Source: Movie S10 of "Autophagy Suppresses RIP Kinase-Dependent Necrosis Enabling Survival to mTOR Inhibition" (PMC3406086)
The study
The authors treat human renal cell carcinoma lines in culture with chloroquine (CQ), which prevents lysosome acidification and so blocks the degradation step of autophagy, and with the mTOR inhibitor CCI-779 (temsirolimus), alone or together, and ask how the cells respond.

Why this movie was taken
It is one of 16 time-lapse movies covering two lines (RCC4 and A498), each with or without re-expressed VHL, a tumour suppressor mutated in these lines, under four conditions: normal medium, CQ, CCI-779, or both. This one is A498 with VHL in 40 µM CQ alone. It is a single grey-level transmitted-light view on an inverted microscope, with no fluorescent marker. Images were taken every 10 min for 30 h (182 frames). The numbers printed at the top appear to be stage coordinates, not a clock. No scale bar is visible. The paper does not say how long after drug addition filming began.

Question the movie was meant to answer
How do the shape, number and survival of VHL-expressing A498 cells change, if at all, over time in CQ alone?

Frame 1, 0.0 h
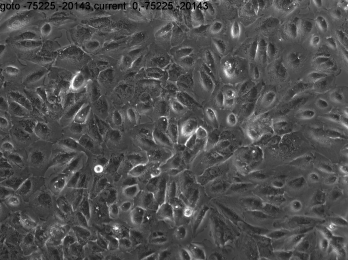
These A498 renal carcinoma cells form an almost continuous adherent sheet, and the experiment asks whether they can stay spread, dividing and alive when their lysosomes stop degrading cargo. Normally, autophagosomes enclose worn organelles and proteins and fuse with acidic lysosomes, whose hydrolases return amino acids and lipids to the cell. Chloroquine, a weak base, is trapped in lysosomes and raises their pH, so undigested cargo should build up. In many cell types this swells the compartments into visible vacuoles. Re-expressed VHL restores the ubiquitin ligase component that marks HIF-α for destruction, which may change how much the cells depend on this recycling. mTOR is not inhibited here, so any response reflects chloroquine without CCI-779.

At this point most cells look well attached: they are flat, spindle-shaped to polygonal, and pressed against neighbours along shared borders, with local groups aligned. A few have rounded up and become refractile; one frame cannot say whether they are entering mitosis or dying. Several much larger cells have granular cytoplasm, perhaps polyploid or already loaded with vesicles. Widespread vacuolation is not evident, although small vacuoles could be missed at this resolution. Because the time since drug addition is unknown, this is a starting reference, not an untreated baseline.

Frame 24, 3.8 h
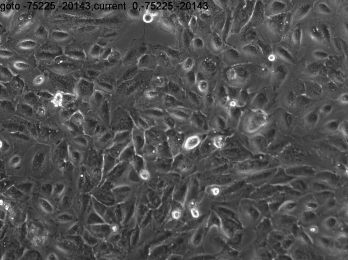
The sheet is still mostly attached and motile, while a small, shifting minority of cells rounds up. Spread cells keep sliding past one another and remaking their borders, so actin-driven migration continues. Meanwhile, compact, refractile cells appear singly or in pairs.

Mitotic rounding usually resolves within about an hour or two. Here, a large oval cell near the centre stays rounded from 0.7 h onward without visibly respreading. Below it, one cell is already compact at the start, a second joins it by 1.0 h, and both are still compact at 3.8 h. Another, on the left, rounds by 2 h and is irregular and lobed by 3.8 h, consistent with blebbing. These probably include dying cells, although mitotic arrest could explain some. By contrast, a cell just right of the oval one is smoothly round at 3.3 h and already lobed by 3.8 h, a pace that fits division. One large granular cell contracts, then partly flattens, so rounding is not always terminal.

A smooth area, either bare or covered by very thin lamella, has opened near the top beside a rounded cell. Widespread vacuolation is still not evident. Stalled lysosomal degradation may be stressing susceptible cells first, but untreated A498+VHL cells also round up and bleb singly, so ordinary division and turnover remain possible.

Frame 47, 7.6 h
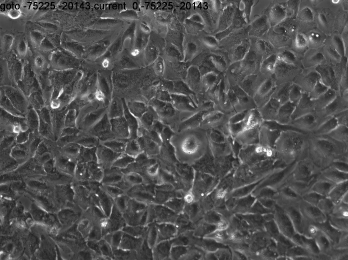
The sheet stays adherent and keeps remodelling, with no wave of detachment, so blocked lysosomal degradation has not yet cost most cells their adhesion. Refractile cells remain a scattered minority, and cells now occupy much of the smooth area near the top.

The central oval cell corrects my earlier suspicion of death: it begins extending a lamella around 5 h and by 7.6 h is a broad, thin disc around a still-raised centre. That takes renewed actin-driven protrusion and substrate adhesion. It respreads as one large cell with no visible division; exit from a stalled mitosis is possible, but its nucleus cannot be read. Of the compact pair below it, one member loses its refractility from about 4.0 h and is no longer distinct by 5.8 h, while the other stays round.

To the right, a cell is smoothly round at 6.1–7.0 h, breaks into blebs at 7.1–7.3 h and has gathered into two compact bodies by 7.5–7.6 h. Untreated A498+VHL cells pass through the same round, blebbing and re-compacting stages within about an hour, so this is probably division, though nuclei are not resolved. The large granular cell nearby contracts into an irregular ridge, perhaps under stress or squeezed by neighbours. Obvious vacuolation remains absent, so lysosomal swelling is either modest or unresolved here.

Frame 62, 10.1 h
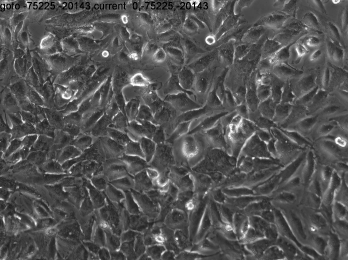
Individual cells are switching quickly between adhesion and contraction while the sheet as a whole stays attached, so blocked lysosomal degradation is still not causing general collapse. The sharpest change is in a large, thin, granular cell in the upper middle: within ten minutes, between 9.3 and 9.4 h, it retracts into a bright, irregular body and leaves bare substrate. Such rapid retraction probably means actomyosin tension overcame its adhesions; by 10.1 h neighbours have narrowed the gap.

Not all rounding is failure. Below and right of the central disc cell, one cell rounds by 8.1–8.5 h and is flat and elongated by 9.6 h, a mitosis-like timescale, though daughters are not resolved. The paired bodies from 7.6 h also flatten into the sheet by about 9.3 h, which fits respreading daughters. At upper right, a cell round at 9.0 h is lobed by 9.4 h and already losing refractility by 10.1 h, again like division. One near the bottom turns lobed by 9.6 h, and a cell pressed against the large granular one rounds at 9.1–9.4 h and breaks into a bright cluster by 9.6 h; their fates are open. The disc cell stays spread, and clear vacuolation is still absent.

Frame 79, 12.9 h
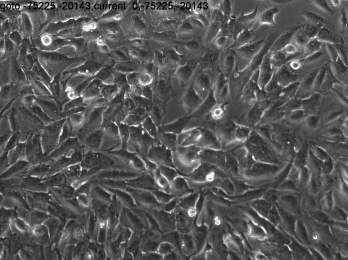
The sheet is still renewing its contacts, but recovery now clearly differs from cell to cell, so chloroquine is not forcing every rounded cell down one path. Just above and right of the disc cell, one cell is smoothly round at 10.8–11.1 h, lobed from 11.3 h and flat again by 12.9 h. That timing fits mitosis with blebbing daughters, though two nuclei are not resolved.

Others do not recover so quickly. A compact cell farther right, emerging from the bright cluster beside the large granular cell, and one below the disc cell both stay refractile from about 11 h to 12.9 h. Death or mitotic delay could explain either. Lower down, the remaining member of the compact pair from the first hour has now stayed round for about 12 h, tugged along by neighbours on a short tail; that is far too long for normal mitosis and favours death or arrest. The large retracted cell remains bright and granular until 11.9 h, then loses much of its bulk; a paler round cell occupies its place at 12.9 h, but its identity is uncertain.

Smooth gaps or very thin lamellae persist above the disc cell, which turns angular but stays spread, so local contraction is probably outpacing refilling there. Clear vacuolation is still absent.

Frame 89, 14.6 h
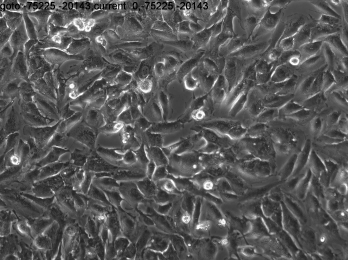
The sheet still supports rounding on a mitotic timescale, while other cells stay contracted for hours. Left of the disc cell, one cell rounds smoothly by 13.4 h, holds that shape past 14.1 h, blebs at 14.3 h and is two irregular clusters by 14.6 h. Another near the bottom rounds at 13.4–13.8 h, is lobed by 14.1 h and begins to flatten by 14.6 h. Both sequences fit division, when cortical tension rises and daughters bleb as they readhere, but apoptotic fragmentation is not excluded, especially for the more granular first pair.

By contrast, the refractile cell below the disc cell has not respread in more than three hours, which makes normal mitosis unlikely and points to arrest or death. The disc cell itself flattens, losing most of its raised centre.

The bare area above it widens as a bordering cell curls into a bright ring around 14.1 h, and another opens beside the first rounding cell, so retraction locally exceeds refilling. Clear vacuolation remains absent.

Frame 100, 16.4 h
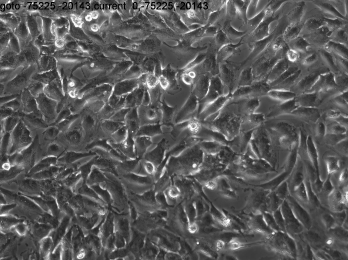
Cells keep rounding and blebbing one by one while the sheet stays attached and motile. The curled cell beside the upper bare area was probably entering mitosis rather than simply retracting: it is smoothly round at 15.1–15.6 h, blebs violently at 15.7 h, and has gathered into two unequal, compact bodies by 16.1–16.4 h. Re-forming compact bodies fits cytokinesis better than apoptotic fragmentation, although their survival is unproven.

The pair left of the disc cell now follows two fates. One body rounds up again at 14.9–15.6 h, then within ten minutes gives way to a low, lobed patch that fills the bare area beside it, and by 16.1 h flat cells with visible nuclei lie there. Abrupt respreading, perhaps helped by neighbours moving in, fits better than detachment. The other dwindles to granular remnants, which looks like a dying cell or shed fragments.

The long-refractile cell below the disc cell collapses into an irregular patch from 14.9 h, through either death or delayed mitotic exit. To its left, a cell that has been a contracted ring since about 13 h tightens by 15.2 h and has not respread by 16.4 h. Migration fills some spaces as others open, and obvious vacuolation remains absent.

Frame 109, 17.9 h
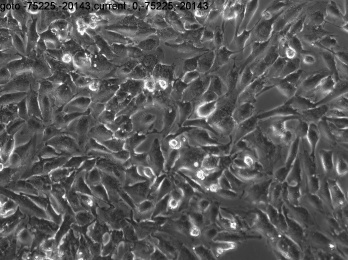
The sheet is repairing gaps by spreading and migration, while some contracted cells still fail to recover. The unequal pair beside the upper central gap now supports division: both bodies lose refractility from 16.9 h, and by 17.9 h flat cells occupy their place. Neighbours cover the adjoining substrate by about 17.2 h. Below another, still-bright pair just to the left, a large cell with a raised centre extends a lamella into a broad disc, so actin protrusion and new adhesion remain possible under lysosomal blockade.

That bright pair is not a pair of sisters: one member has been contracted since about 12.9 h and the other drew up beside it only around 15.7 h, and neither has respread. A granular refractile cell nearby also stays compact with a ragged collar while shifting through the sheet; it is the compact cell that emerged near the disc cell around 11 h, so after seven hours it is probably dying and carried by neighbours. Between them and the right-hand gap, spread cells draw into a thick, smooth ring by 16.9 h, either mitotic entry or retraction.

Spindle cells farther down converge on one point, perhaps pulling on a shared focus of tension. New space opens near the bottom and at right, so repair is only local. Clear vacuolation is still absent.

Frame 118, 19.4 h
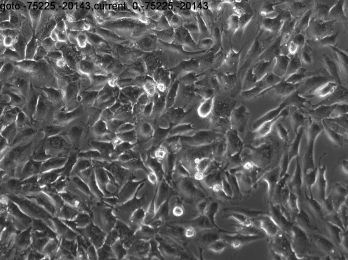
The sheet's adhesions remain plastic, and spreading under chloroquine proves reversible: the broad disc cell below the bright pair loses its thin lamella between about 18.4 and 18.9 h and ends as a compact oval, still attached, as neighbours move in. Probably its protrusion stalled and its edge retracted, though neighbours may partly overlap it. The spindle cells' shared focus loosens after 18.9 h and migration fills the gap above it, so that convergence was transient.

The thick-ringed cell to the right stays undivided for over two hours and tapers into a tail, making ordinary mitosis less likely than contraction with one retained attachment, or a delayed mitosis. The bright pair still has not respread. The ragged-collared cell drifts on, and a granular body lies separate from it by 19.2 h, perhaps shed debris, which favours death.

At right a spread cell draws into a narrow ridge, and gaps there and near the bottom widen, so retraction is outpacing repair locally. Clear vacuolation is still absent.

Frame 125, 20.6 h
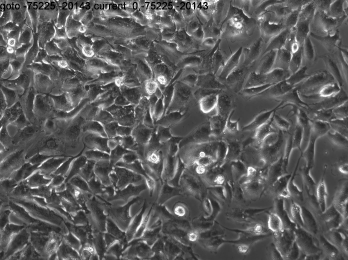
Contraction is still gaining recruits while few of the long-contracted cells recover. At the far upper left, a spread cell draws up abruptly and is refractile by 19.4 h; a second rounded cell moves in from outside the field at 19.6–19.7 h and the two sit pressed together from 19.9 h. They look like twin daughters, but the second body arrives separately, so no division is seen here. Both remain compact at 20.6 h.

The thick-ringed cell now looks less like normal mitosis. It has stayed undivided for over three hours, and by 20.6 h its taper has become a blunt, cup-like body, so contraction or prolonged mitotic delay is likelier. Below it, neighbours draw apart after about 20.2 h and open a smooth gap. The bright pair and the ragged-collared cell, compact for more than nine hours, also remain unspread.

Near the upper right, a contracted cell's place is taken by refractile lobes by 20.2 h, either blebbing or fragmentation. At left, large thin cells still hold broad contacts, so adhesion is not failing generally. Clear vacuolation remains absent.

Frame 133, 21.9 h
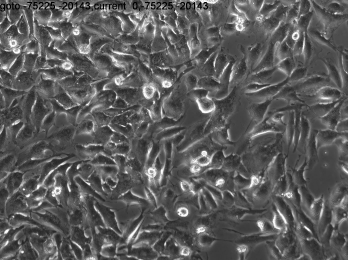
The sheet is redistributing its cells, closing one gap while another widens, as several contracted cells fail to recover. Spread cells migrate into the space left of the thick-ringed cell by 21.9 h, and compact cells now occupy much of the area held by large thin cells at left. Farther right, spindle cells align in parallel, but the gap at the right edge grows.

The two touching rounded cells at the upper left are still small and refractile about two hours after they met, too long for ordinary mitotic rounding. In the cluster right of the ragged-collared cell, the lower body blebs from about 21.0 to 21.4 h, then compacts again. The round cell below it elongates and re-rounds by 21.7 h, so its cortex probably remains contractile even without respreading.

At lower left, a cell rounds by 20.9–21.0 h, turns lobed by 21.2 h and is compact and granular by 21.9 h; division and death both remain possible. The ridge-shaped cell at right shortens and loses refractility by 21.7 h, probably by flattening. Clear vacuolation is still absent.

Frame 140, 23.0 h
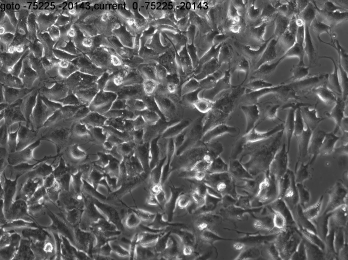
Several long-contracted cells are finally losing their rounded shape, but only some look like recoveries. The round cell low in the central cluster, which I had described as not respreading, puts out a thin skirt by 22.5–22.7 h and is an open, flattening crescent by 23.0 h. It had been contracted since about 13 h and fully round since about 15 h. Flattening now needs renewed protrusion and adhesion, yet no daughters are visible, so delayed mitotic exit or simple relaxation both fit.

The bright pair dims together between 22.2 and 22.5 h, leaving granular, ragged bodies that do not clearly spread. Partial flattening is possible, but dying cells whose membranes have failed also lose refractility. The cluster above the respreading cell becomes similarly loose and granular. The touching pair at upper left remains compact, over three hours after the two cells met.

New contraction continues elsewhere: near the bottom, a bright spindle-shaped cell is replaced by an oval ring by 22.7 h, perhaps entering mitosis, while another cell draws up at left beside a smooth gap. Spreading cells narrow the gap right of centre, but the right-edge gap persists. Clear vacuolation is still absent.

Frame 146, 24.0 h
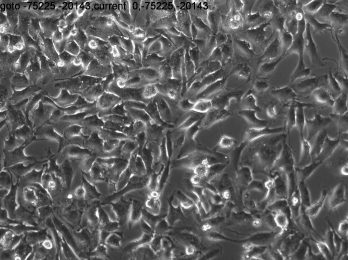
Blocked lysosomal degradation still leaves these cells able to contract and respread, and both happen quickly here. Right of centre, a spread cell pulls into a compact, bright-edged body between about 23.7 and 23.9 h, enlarging a gap that had begun to reopen from about 23.2 h. That speed suggests adhesion release under actomyosin tension, although mitotic entry cannot be excluded.

Recovery runs alongside. The cell that drew up beside the left-hand gap closes into a ring, then flattens by about 23.7 h. The oval ring near the bottom opens out by roughly the same time; without visible daughters, brief contraction fits as well as mitosis. The thick-ringed cell, contracted for about seven hours, rounds up again, then becomes a lower, lens-shaped body by 24.0 h, so it has not detached or fragmented.

Near the top, small bright bodies now sit within one rounded outline. They could be blebs, engulfed fragments or swollen vesicles, but widespread vacuolation remains absent. Several compact, granular cells still do not respread.

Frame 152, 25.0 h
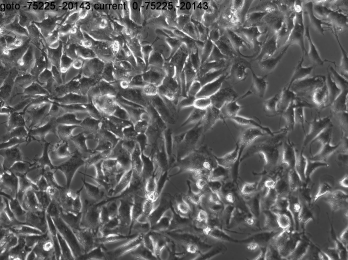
The sheet is still exchanging contraction for spreading, and retraction is gaining on the right. The compact cell that pulled in beside the gap right of centre elongates by 24.5 h and lies flat along the gap's border by 24.9 h. Recovery in about an hour without visible daughters favours transient contraction over mitosis. Next to it, the large, thin granular cell withdraws from its left side from about 24.4 h, leaving smooth substrate and ragged dark strands, probably retraction fibres at sites where adhesion holds. A cell below it draws into a compact body over the same period.

Higher up, cells thin into spindles as the spaces between them widen. At the right edge, one cell extends a granular fan by 25.0 h, so protrusion continues.

The bodies within one outline near the top become an irregular cluster by 25.0 h, which looks more like blebbing or fragmentation than stable vacuoles. Left of centre, a large cell becomes raised and coarsely granular; vesicle accumulation is possible, but general vacuolation is still not evident.

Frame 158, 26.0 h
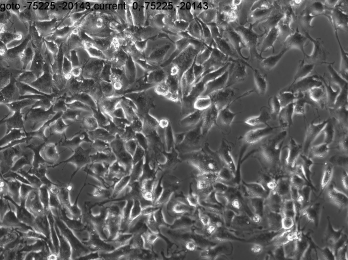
Adhesion is giving way locally as several cells contract, so gaps are widening even though most of the sheet stays attached. In the centre, a long spread cell thins at its edges, then between about 25.7 and 25.9 h snaps into a small refractile body with a short tail, leaving bare substrate. Such speed suggests that actomyosin tension overcame its adhesions, although mitotic entry or early death is possible. The granular cells just above gather into a bright, lobed cluster over the same period, perhaps pulled together as that contact was lost.

Right of centre, cells bridging two gaps shorten into compact bodies and the spaces begin to join. The left-hand gap also widens. Another small cell, refractile by 25.2 h, has not respread by 26.0 h.

The raised, coarsely granular cell left of centre loses its bulk from 25.4 h and gives way to several separate spindle outlines, so overlapping cells now seem likelier there than vesicle accumulation. Widespread vacuolation remains absent.

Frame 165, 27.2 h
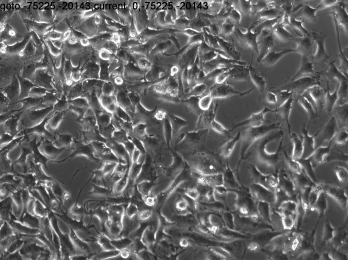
Contraction and respreading are still running side by side, so most cells keep a working cytoskeleton and adhesion under chloroquine. The small refractile body left when the central cell snapped back does not respread: its outline turns scalloped by about 26.5 h and stays so. That probably means blebbing, where cortical pressure pushes membrane away from the actin cortex, in early death or a disturbed mitosis. The lobed cluster just above it loses refractility by 26.4 h and lies low and coarsely granular, either spreading or failing. A brighter cluster at lower right similarly becomes a broad granular patch around a still-bright core.

At upper left, a spread cell shortens after 26.2 h and is smoothly round by 26.9 h, which fits mitotic entry but shows no division yet.

Right of centre, cells elongate and one spreads a broad lamella, partly refilling the lower gap. The left-hand gap stays open, crossed by thin processes. Coarse granularity is clearer in a few cells, but widespread vacuolation remains absent.

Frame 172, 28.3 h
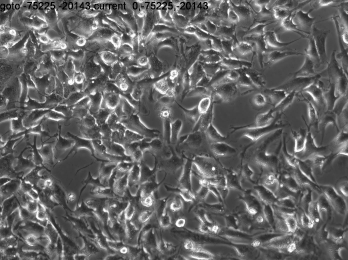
Contraction and recovery continue side by side, and the cells that already looked compromised keep failing while their neighbours stay attached. The scalloped body left by the snapped-back central cell loses its bulky blebs between about 27.5 and 27.8 h, leaving a smaller bright core with a faint fringe. Shrinkage after blebbing favours death, though the fringe could be a weak attempt at spreading. The granular cluster above it stays low and coarse, neither spreading further nor clearly contracting, so its earlier flattening has not become a recovery.

The upper-left cell I suggested was entering mitosis broadens and dims by about 27.8 h into an oval with a raised centre. With no daughters visible, transient contraction now seems likelier, or mitotic exit without division. Low in the centre, another cell draws up into a small, smooth ring between 28.2 and 28.3 h and uncovers bare substrate, either entering mitosis or retracting.

Beside the right-central gap, a cell rounds by 28.3 h, so that space is not being refilled there. Another gap opens in the upper centre from about 27.8 h, while the left-hand gap persists. Widespread vacuolation remains absent.

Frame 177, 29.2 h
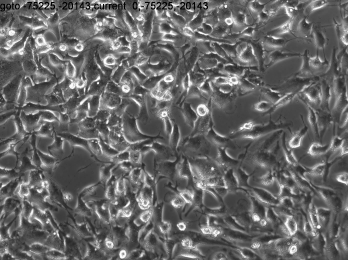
The cells are still cycling between tension and spreading under chloroquine. Left of the right-central gap, an oval cell rounds by 28.5 h, turns lobed at 28.7 h and is smoothly round again at 29.0–29.2 h. It is the thick-ringed cell first seen contracting by 16.9 h, so after twelve hours its cortex is still strongly contractile; that makes a fresh mitotic entry unlikely and a prolonged arrest or persistent contraction likelier. The rounded cell across the gap elongates, and another on the lower border collapses into a small granular body by 29.0 h, perhaps blebbing.

In the upper left, the oval cell, probably the one I thought had left its rounded state, draws back into a bright ring by 29.0 h, so its flattening was incomplete. Two nearby cells instead lose refractility and come to lie low and granular, apparently respreading. Neighbours cover most of the upper-central gap, while a retracting edge enlarges another space below.

Low in the centre, a ring-shaped cell ends up touching a lobed neighbour that was already contracted beside it, so the pair is not evidence of division. The small ring below them stays smoothly round for most of an hour. The small scalloped remnant stays compact, which further favours death. Widespread vacuolation remains absent.

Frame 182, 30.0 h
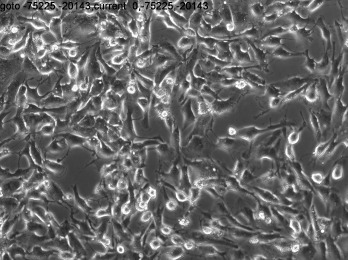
The sheet ends the film still attached and motile, but with more open substrate than at the start and many contracted cells, so chloroquine has not caused wholesale loss here. The thick-ringed cell left of the right-central gap loses its refractility between 29.3 and 29.5 h, after more than twelve hours contracted, becoming a low, granular, angular patch. Very late mitotic exit or relaxation is possible, but no daughters are visible, and membrane failure would also dim it. Beside it, a granular cell pushes a ragged lamella along the gap, so protrusion persists.

The upper-left ring opens into a lobed crescent. The two touching cells low in the centre separate slightly and stay rounded, while the small ring below them turns lobed by 29.5 h, about an hour after it formed; mitotic exit and death both fit. The scalloped remnant stays compact. Another gap opens near the top of the upper centre from about 29.3 h, and spindle cells advance into the left-hand gap without closing it.

Widespread vacuolation never became evident. Overall, survival is mixed. Untreated A498+VHL cells filmed the same way also round, divide and sometimes stay round for hours, but their sheet closes and stays spread to 30 h, so the narrowing and gap opening are the changes best linked to chloroquine.

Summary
Autophagosomes normally deliver worn cell components to acidic lysosomes for degradation and recycling. Chloroquine should block the end of that route, by raising lysosomal pH or, as other work argues, by preventing fusion (discussed in PMC9701069), though nothing here reports it directly. At 0 h the A498+VHL cells form a nearly continuous sheet of broad, closely apposed cells. For about 10 h they keep migrating and remaking contacts, while scattered cells round up. Some respread, including a large cell rounded from 0.7 h that flattens from about 5 h. Others round, bleb and flatten within about two to three hours, consistent with division (6.1–9.3 h, 10.8–12.9 h), and a cell round at 15.1 h gives two bodies that flatten by 17.9 h. Others stay contracted for many hours, and a few dwindle, probably dying.

From about 14 h, retraction increasingly competes with refilling. Gaps open and close, then widen and persist at 24–26 h. By 30 h many cells are narrow or stellate, joined by thin processes and crowded into clusters around bare substrate. Compact, refractile cells rise from about 5 to about 27 in the field by a rough automated count. Most cells remain attached, and migration continues.

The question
The movie answers this partly. Shape clearly changes: broad, tightly packed cells at 0 h give way to narrower, more contracted cells with open spaces, visible at 20.6 h and strongest at 26.0–30.0 h. The matching untreated movie does the opposite, filling in to a closed, spread sheet by 30 h, so this change is best attributed to chloroquine, although each condition is one field. Survival is mixed: most cells stay attached, while a minority fail to respread or fragment. Likely deaths include granular remnants that dwindle at 14.6–16.4 h, a cell that stays compact from about 1 h to the end, and the remnant shrinking at 27.5–28.3 h, but no death marker confirms them. Rounding alone is not proof, since untreated cells also round, bleb and sometimes stay round for four to five hours. Number is unresolved: I made no count of all cells, probable divisions offset losses, and cells cross the field edges. Open substrate need not mean fewer cells, because they also narrow and crowd. Chloroquine plus CCI-779 in the same line strips most of the sheet by 30 h, whereas CCI-779 alone leaves it closed, so the loss with chloroquine alone is comparatively mild.

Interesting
1. Some cells stay contracted far longer than a mitosis, then flatten without visible daughters: one rounded from 0.7 to about 5 h, one contracted from about 13 to 22.5 h, and one from 16.9 to 29.3 h that ends as a granular patch. This could be mitotic slippage or failed cytokinesis, producing polyploid cells, non-mitotic contraction, or slow death. Confidence is high for the durations, low for the cause. Fluorescent histone and tubulin imaging, with DNA content and membrane-integrity measurements, would distinguish these.

2. The sheet reorganises into clusters and strands around gaps, sometimes by abrupt retraction (9.3–9.4 h, 25.7–25.9 h). Similar gaps appear in chloroquine-treated A498 cells without VHL, but not in untreated cells of either kind, so VHL is probably not required. Contractility may outpace adhesion. In other cells autophagy turns over focal-adhesion paxillin (PMC5458201), and its loss enlarges paxillin-containing areas (PMC5703610), so adhesions that cannot be recycled might hold, then give way suddenly. I am confident of the pattern but not the mechanism. Low-dose ROCK or myosin inhibition and paxillin or integrin-trafficking assays would test it.

3. Widespread vacuolation never becomes evident at 40 µM chloroquine, only coarse granularity in some cells, whereas retinal ARPE-19 cells vacuolate markedly in phase contrast at 10–20 µg/ml (PMC3125200). Swelling may be mild in A498, or too small to resolve. Confidence is moderate. LysoTracker, LAMP1 imaging and LC3-II/p62 blots, compared with and without VHL, would show whether lysosomes are blocked and enlarged.

